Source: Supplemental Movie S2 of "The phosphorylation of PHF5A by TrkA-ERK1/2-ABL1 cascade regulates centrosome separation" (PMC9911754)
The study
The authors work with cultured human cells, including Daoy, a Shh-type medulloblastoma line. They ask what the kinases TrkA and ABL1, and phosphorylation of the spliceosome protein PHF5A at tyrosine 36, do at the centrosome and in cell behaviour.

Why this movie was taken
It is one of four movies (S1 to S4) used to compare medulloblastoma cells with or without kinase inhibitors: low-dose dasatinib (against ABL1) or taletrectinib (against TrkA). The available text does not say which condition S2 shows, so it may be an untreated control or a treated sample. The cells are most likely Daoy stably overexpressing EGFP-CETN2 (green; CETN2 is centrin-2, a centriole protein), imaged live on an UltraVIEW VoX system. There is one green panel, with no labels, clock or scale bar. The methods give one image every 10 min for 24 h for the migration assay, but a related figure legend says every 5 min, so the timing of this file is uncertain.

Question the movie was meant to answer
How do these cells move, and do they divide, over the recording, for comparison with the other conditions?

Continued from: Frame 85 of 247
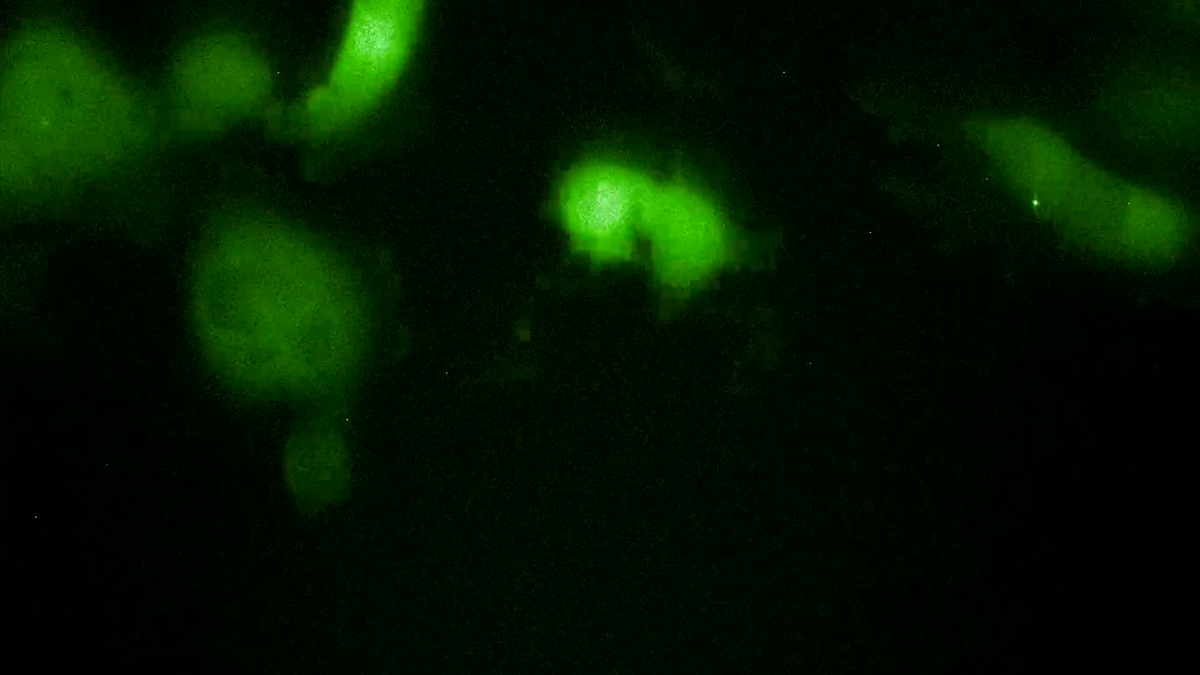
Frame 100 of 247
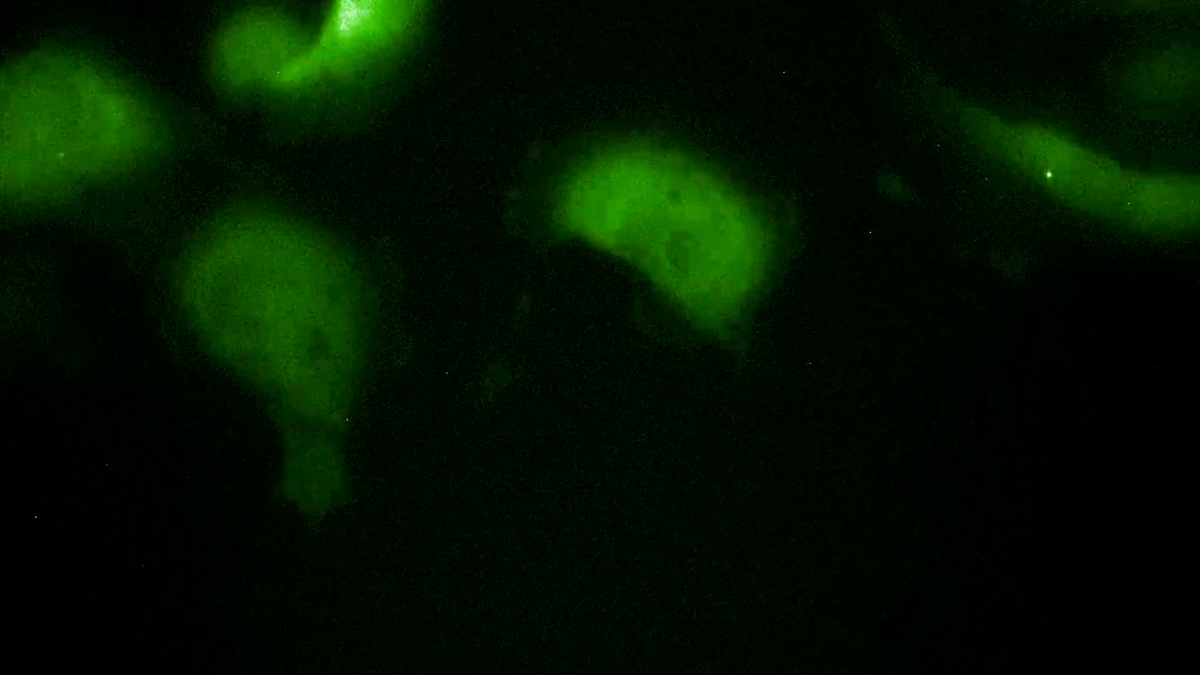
The two daughters lose their visible separation and come to look like one twin-lobed cell. The left daughter dims to match its sister within about five intervals as the cleft fills from above, leaving only a lower notch. Thin lamellae then spread from both outer flanks, and the notch opens into a smooth concave margin. Two readings remain open. Tightly apposed daughters whose flattening edges overlap would merge optically like this; so would a regressing furrow, in which the halves rejoin as a binucleate, tetraploid cell with extra centrosomes. Neither two nuclei, a boundary nor centrioles are resolved, so the frames don't choose. Whether a kinase inhibitor contributes is unknown.

The far-right cell stretches more than it travels: its outer end extends to the edge of view, while its inner end moves little and is drawn into a long tail whose knobbed tip fades late. Its centrosome first shifts slightly toward the daughters, then drifts back outward, staying in the inner part of the body. The lower-left cell's neck thickens, reconnecting its stub as the body becomes pear-shaped. The elongated cell's foot broadens into a sheet against the earlier round cell, which moves to meet it.

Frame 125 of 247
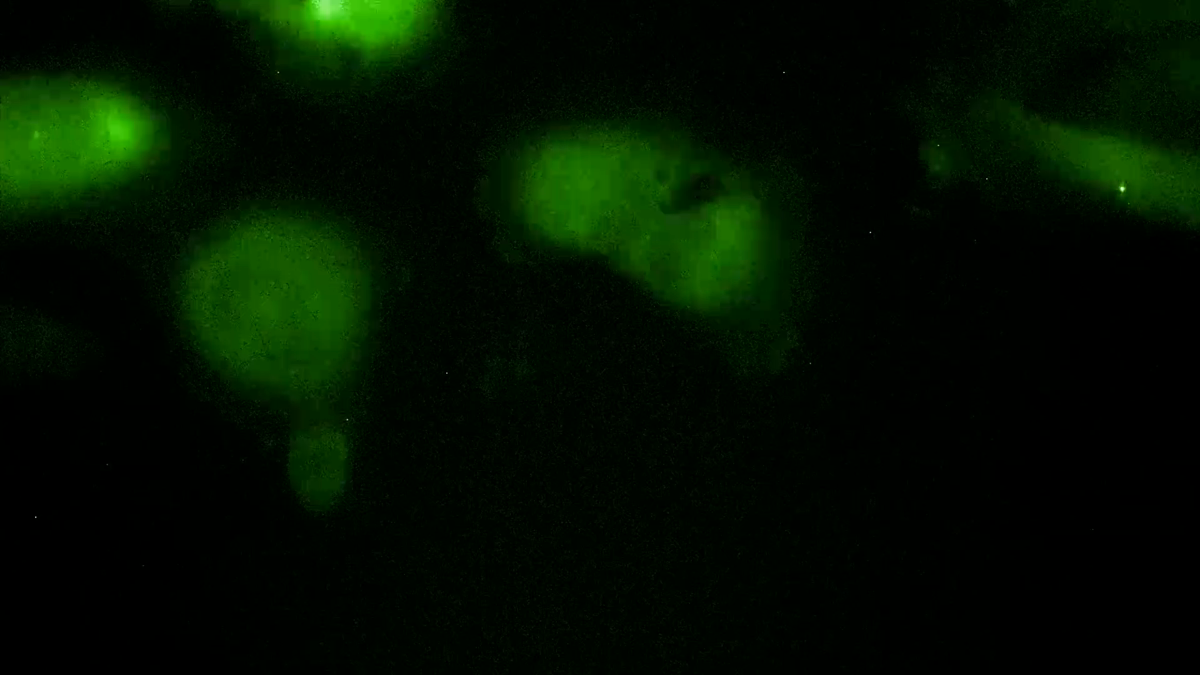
The divided central cell keeps its twin-lobed form instead of blending into one body, which favours two apposed daughters over a regressed furrow. From about midway a faint boundary separates the lobes, and a dark gap beside a small round spot widens from the side opposite the notch. Daughters pulling partly apart would do this; a vacuole enlarging in a binucleate cell would also exclude EGFP-CETN2. Neither two nuclei nor a midbody is resolved.

The far-right cell now moves outward with its centrosome, quickly at first and then hovering with little further gain. Its tail retracts early, leaving small remnants, probably at old adhesions. It then sends a thin process back toward the daughters, whose swollen tip brightens and is withdrawn by the end.

The earlier round cell, compact for dozens of frames, finally spreads into a ruffled sheet and slips largely out of view without dividing, so its rounding was probably loss of adhesion. The lower-left cell rounds as its neck thins to almost nothing within about four intervals, while a vacuole-like spot there fades. The large upper-left cell, now at the left edge, narrows and thickens at its tip, probably by local contraction, its centrosome-like point well behind. No new division occurs.

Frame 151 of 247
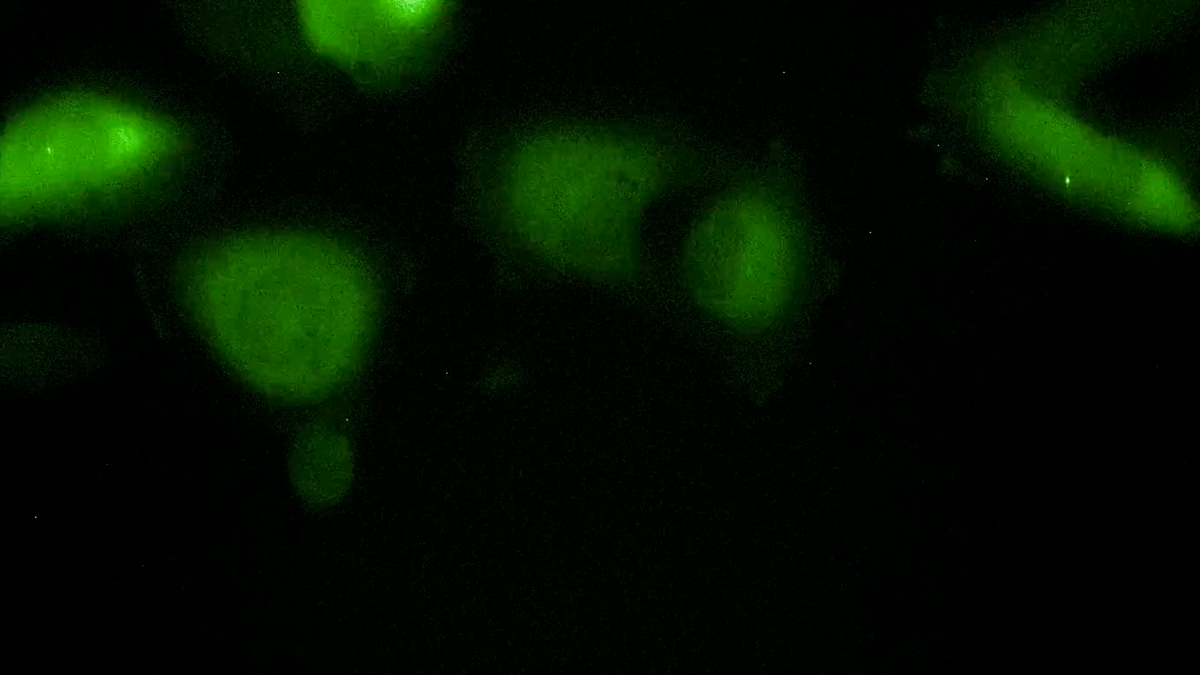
The two lobes of the central cell draw apart almost completely, which makes two daughters far more likely than a regressed furrow. The gap widens slowly, the link beside the old notch thins, and by the last interval or two a dark space separates the bodies. Opposed crawling would do this, each daughter pulling on its outer adhesions. Faint material still borders the gap above, so a thin bridge or overlapping lamellae can't be excluded, and no midbody shows. The right daughter's dim, rounded inner side is probably its nucleus or a vacuole.

The far-right cell reverses toward the daughters. Small ruffles appear beyond its tapered end and then along its lower side while the centrosome is still moving outward or pausing; centrosome and body follow afterwards. Here protrusion precedes centrosome movement. As its rear end draws in, the body shortens and thickens, and the ruffles fade.

The lower-left cell's neck briefly thickens, then thins again; its nuclear oval persists.

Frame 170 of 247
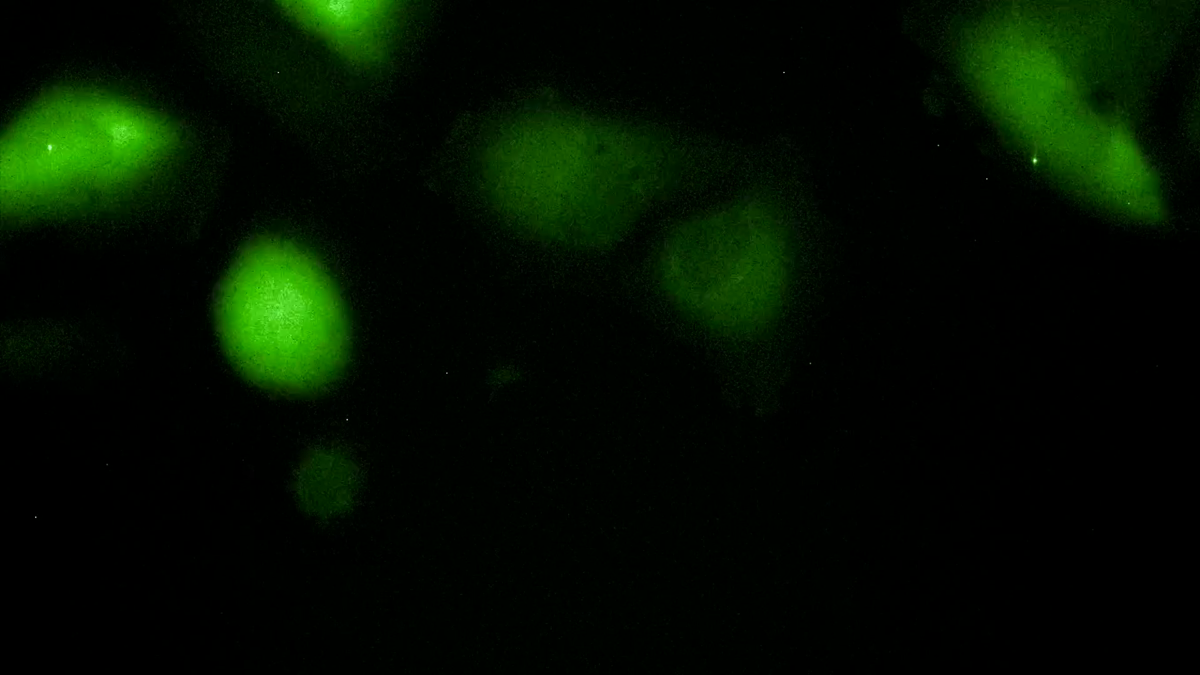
The lower-left cell, in interphase until now, rounds up and is probably entering mitosis. Its neck disappears first, then the body slowly narrows toward an upper taper as its nuclear oval becomes hard to see. In the last two or three intervals it contracts into a compact, bright ovoid, as cortical actomyosin tension and loosening adhesions would produce. The central cell rounded similarly before dividing, but thickness and brightness could hide an intact nucleus, no spindle poles show, and detachment or early death remains possible. The stub stays behind as a dim, round body, probably a pinched-off cytoplasmic fragment, though an unseen thread may persist.

The two daughters respread and dim as they flatten. The dark space between them narrows to a seam, so their separation was partly reversed. The right daughter shows a rounded outline, probably its nucleus. A dim, flat cell, perhaps the earlier round cell respread, crawls in from above and extends its thin front toward the left daughter.

The far-right cell broadens toward the daughters while its tail end draws in. Its centrosome pauses, then follows along the convex margin facing them, again lagging behind the reshaping body.

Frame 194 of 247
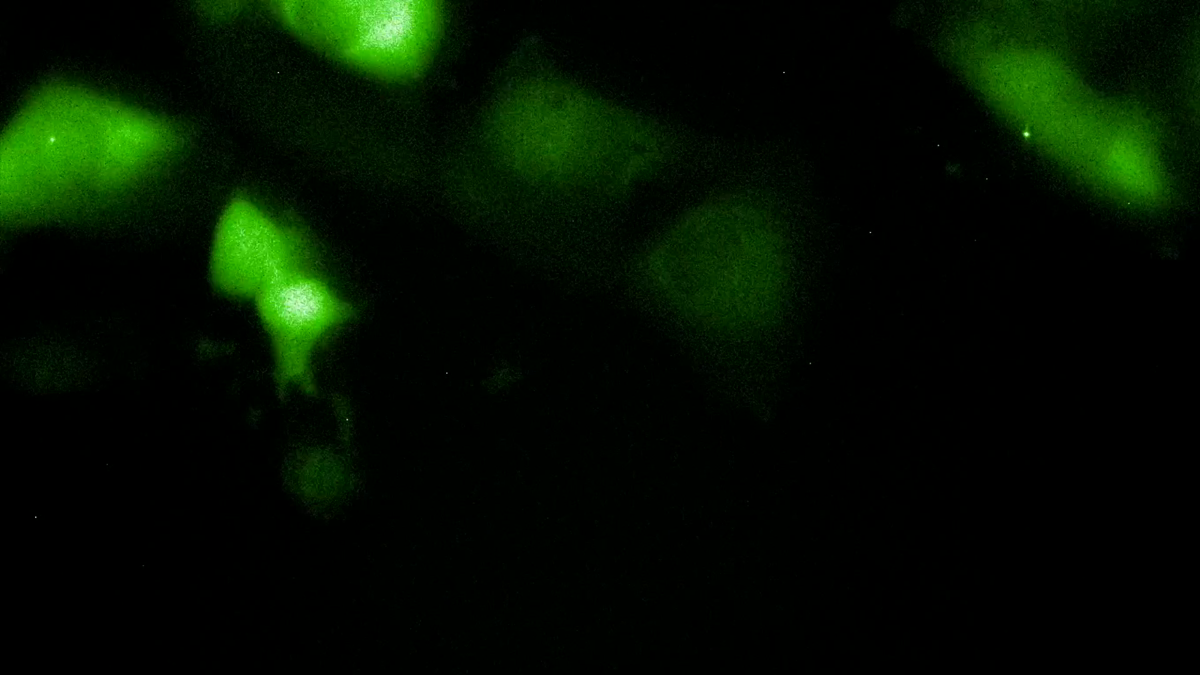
The lower-left cell divides, confirming mitosis and ruling out the detachment or early death I left open. It tightens to its roundest about halfway through the rounded phase and keeps condensing, its thickening core saturating with EGFP-CETN2. It then lengthens toward its old stub, with a pointed corner on that side, and one interval later is pinched into two bodies. That order fits anaphase elongation and then an actomyosin furrow, about thirteen intervals after rounding, much like the first division. Poles and chromosomes stay hidden. The daughters line up along the parent's interphase axis; in other cells retraction fibres help position the spindle and guide daughters back over the mother's footprint [PMC7614879], which could apply here.

The daughters respread unequally. The lower one quickly extends a process toward the stub, which then broadens into a forked foot; the upper one later flattens and dims while its sister's core stays thick. They still touch, so abscission can't be judged.

The first division's daughters keep flattening, and their thick bodies shift apart as the left one meets the thin front of the dim cell from above. The far-right cell's centrosome creeps toward its upper end, with little net migration.

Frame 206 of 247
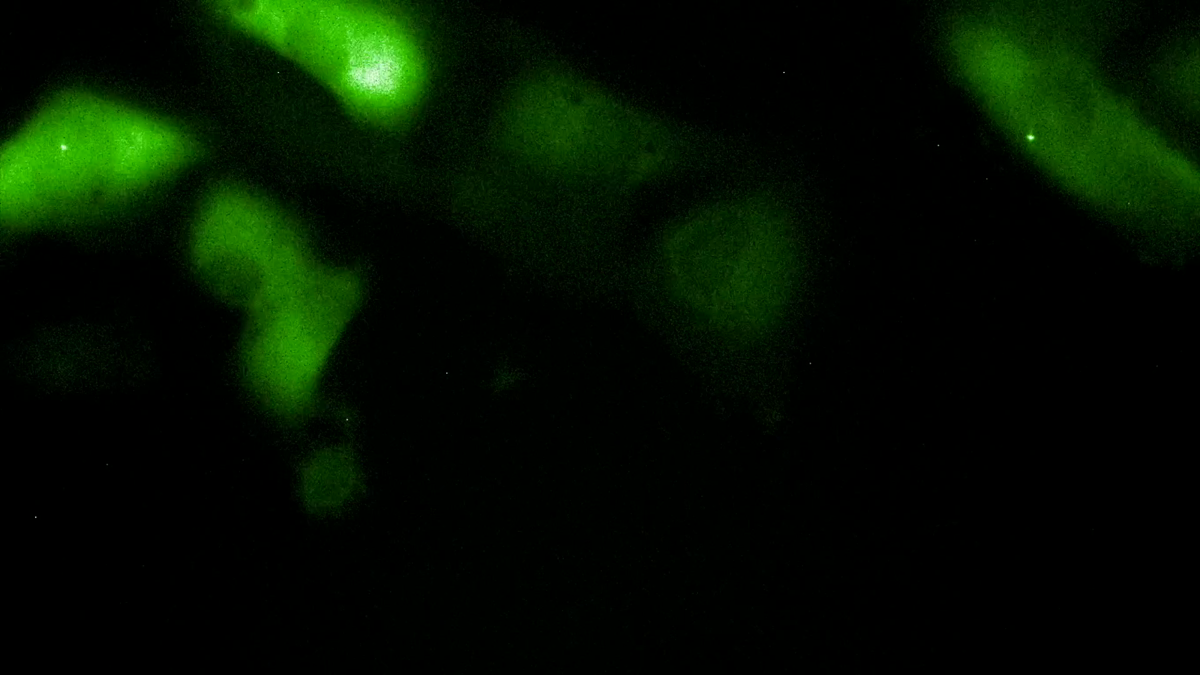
The second division's daughters re-enter interphase spreading, and the lower one rebuilds adhesion faster than its sister. Within two intervals its saturated core dims as the body flattens. Its forked foot gives way to a broader lamella slightly to the side, which widens over the next few intervals before the thick cytoplasm flows into it. Actin protrusion followed by contractile transport of the body would explain that order. The upper daughter rounds out and dims, exposing a darker area on its inner side, probably a re-formed nucleus or vacuole. The boundary between them blurs, but the first pair's later separation warns against calling this furrow regression; abscission remains unresolved.

The abandoned stub rounds up as nearby strands thin, supporting a detached fragment losing its last tethers.

The far-right cell flattens and extends its lower end outward, revealing a probable nuclear oval. Its single centrosome shifts slightly outward, then returns, so this extension proceeds without lasting centrosome movement. The first pair stays flat, the right daughter's nuclear outline now clearer.

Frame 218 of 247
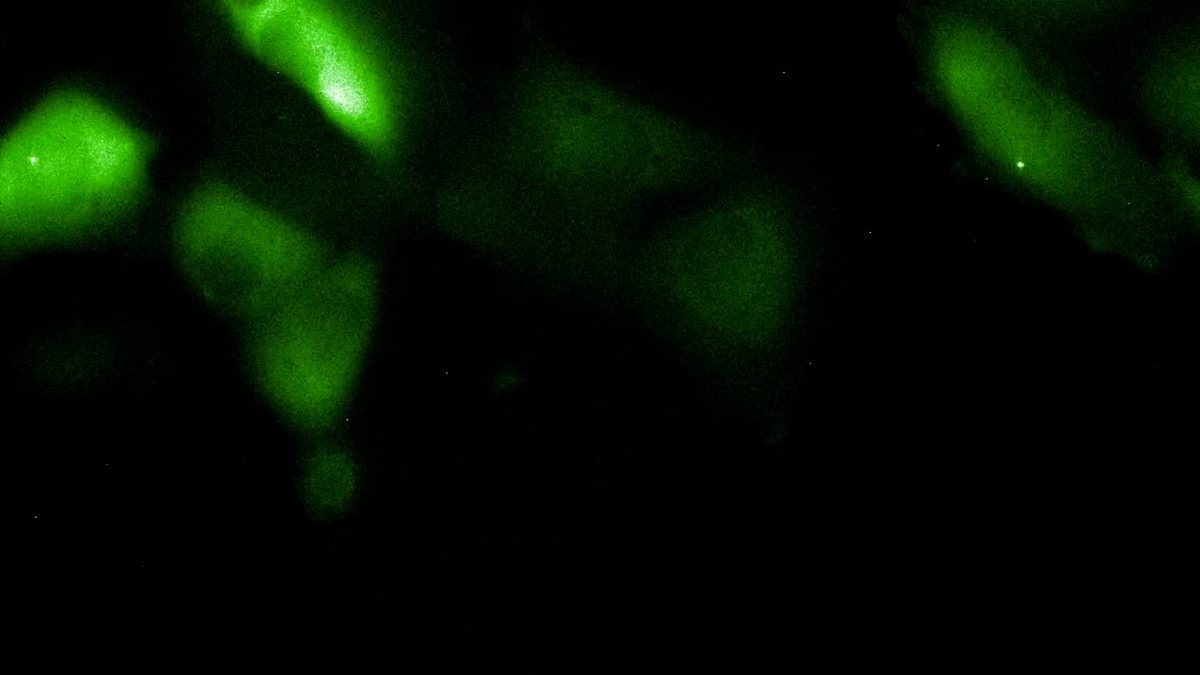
The second division's daughters continue to return to interphase, each rebuilding a nuclear region while its body spreads. The upper daughter's dark area gradually gains a complete rim, so it is more likely a nucleus than a gap, though a vacuole isn't excluded. The lower daughter broadens into a wedge, a faint oval appears in its upper part, and its tip advances almost to the abandoned stub. A faint seam reappears between the sisters, supporting two separate cells, but abscission remains unresolved.

The left-edge cell retracts its pointed front abruptly in the last two intervals, leaving a blunt, slightly ragged edge. Its centrosome was already creeping backward, then follows quickly, suggesting that actomyosin tension built up before an adhesion gave way.

The far-right cell draws thick cytoplasm out of its recent outward extension, leaving a thin, ruffled sheet. Its centrosome drifts along the margin toward that sheet while the body's bulk shifts the other way, another uncoupling of the two. The first pair flattens further, with a clearer dark gap between them.

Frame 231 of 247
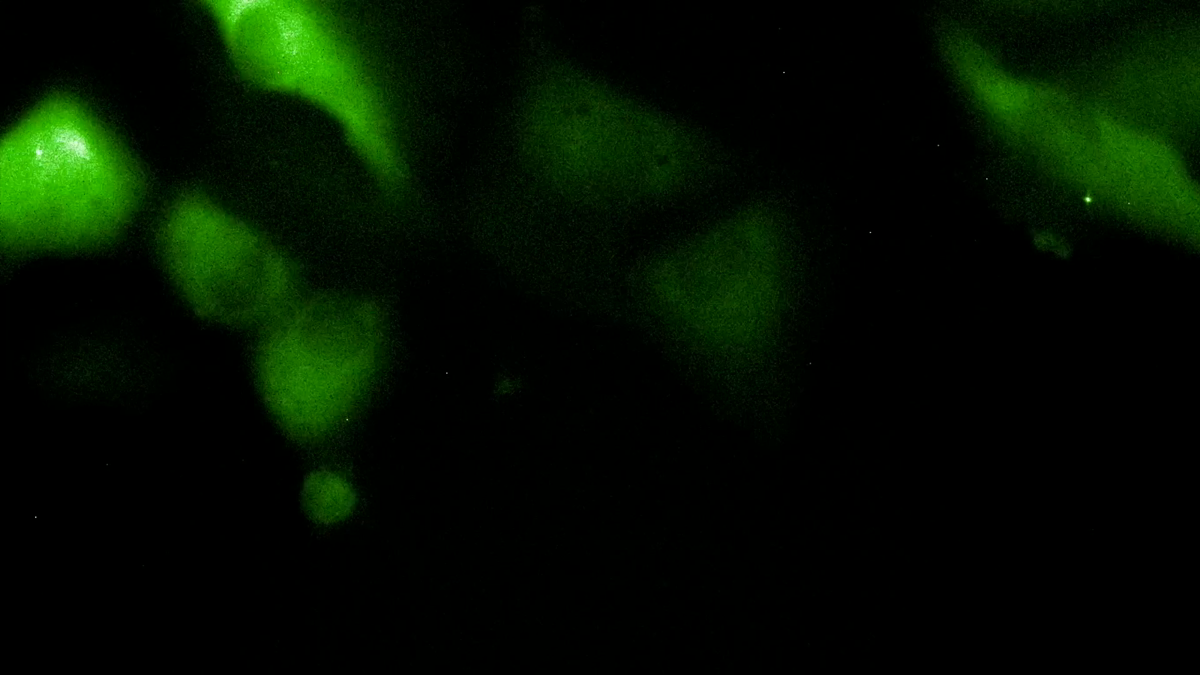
The second division's daughters pull apart, supporting two separate cells and weakening furrow regression further. Their seam sharpens first, then within about seven intervals a notch leaves only a short contact, as each cell's cortical tension rounds it away from its sister. The upper daughter's rimmed oval and a dimmer one in the lower daughter lie on facing sides, consistent with re-formed nuclei. Abscission remains unproven.

The stub turns lobed and ragged, then contracts into a smaller, brighter sphere. Blebbing followed by cortical contraction would explain this and suggests that even a fragment, probably nucleus-free, keeps a working actomyosin cortex.

The far-right cell's centrosome pauses, then moves steadily along the margin as thick cytoplasm streams back toward the outer end and the opposite end tapers. They are coupled this time. A small ruffle beside it is left as a patch.

The left-edge cell thickens locally after its retraction but keeps its angular outline, so it hasn't rounded; its single centrosome-like point could be one centrosome or two still unseparated. The bright cell above the sisters draws its bulk upward, exposing a probable nucleus and leaving a thin tail.

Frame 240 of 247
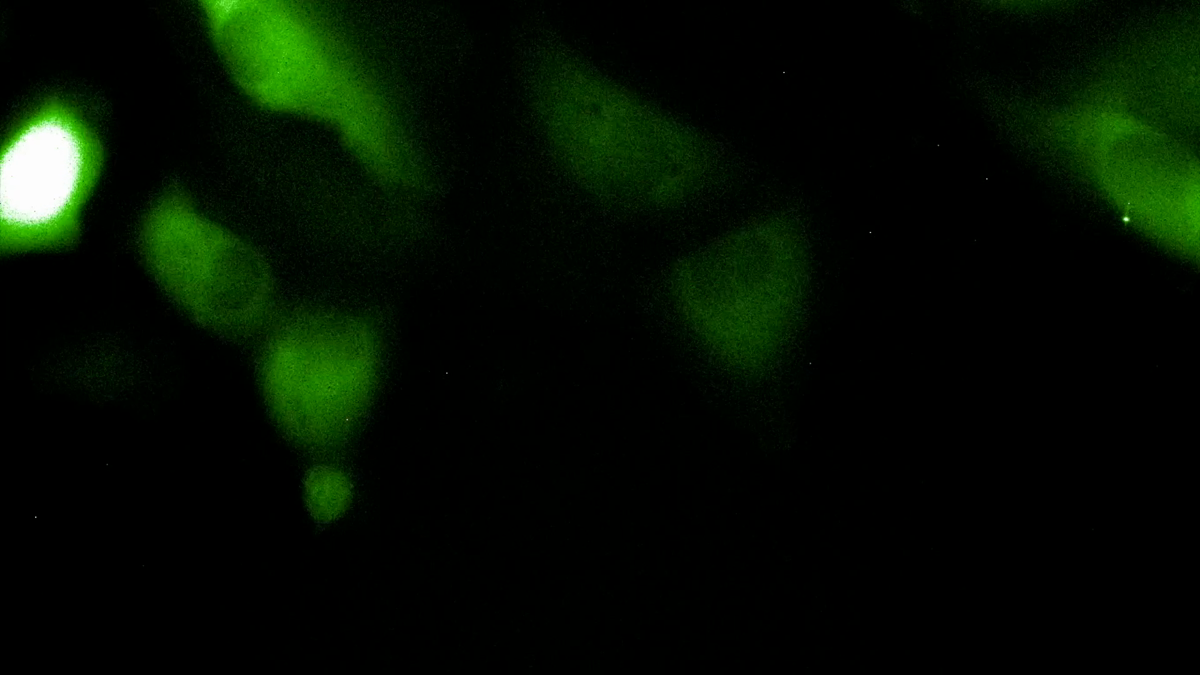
The left-edge cell abruptly rounds up and is probably entering mitosis. Its shape barely changes at first, and one centrosome-like point stays beside the bright core. Within the last three intervals it pulls in its pointed side, becoming a compact ovoid with a blunt lower corner, and the thickening core saturates with EGFP-CETN2. Cortical actomyosin contraction with loosening adhesions would do this, as in the two cells that later divided. No pole separation was seen beforehand and saturation now hides the poles, so detachment or early death remains possible.

The far-right cell keeps migrating outward: its centrosome advances along the margin as the body shortens behind it, still coupled, and a probable nuclear oval emerges. The ruffle remnant it left fades early.

The second division's daughters remain in narrow contact, the upper one's nuclear oval clearer. The first pair loses thin peripheral sheet and becomes slightly more compact.

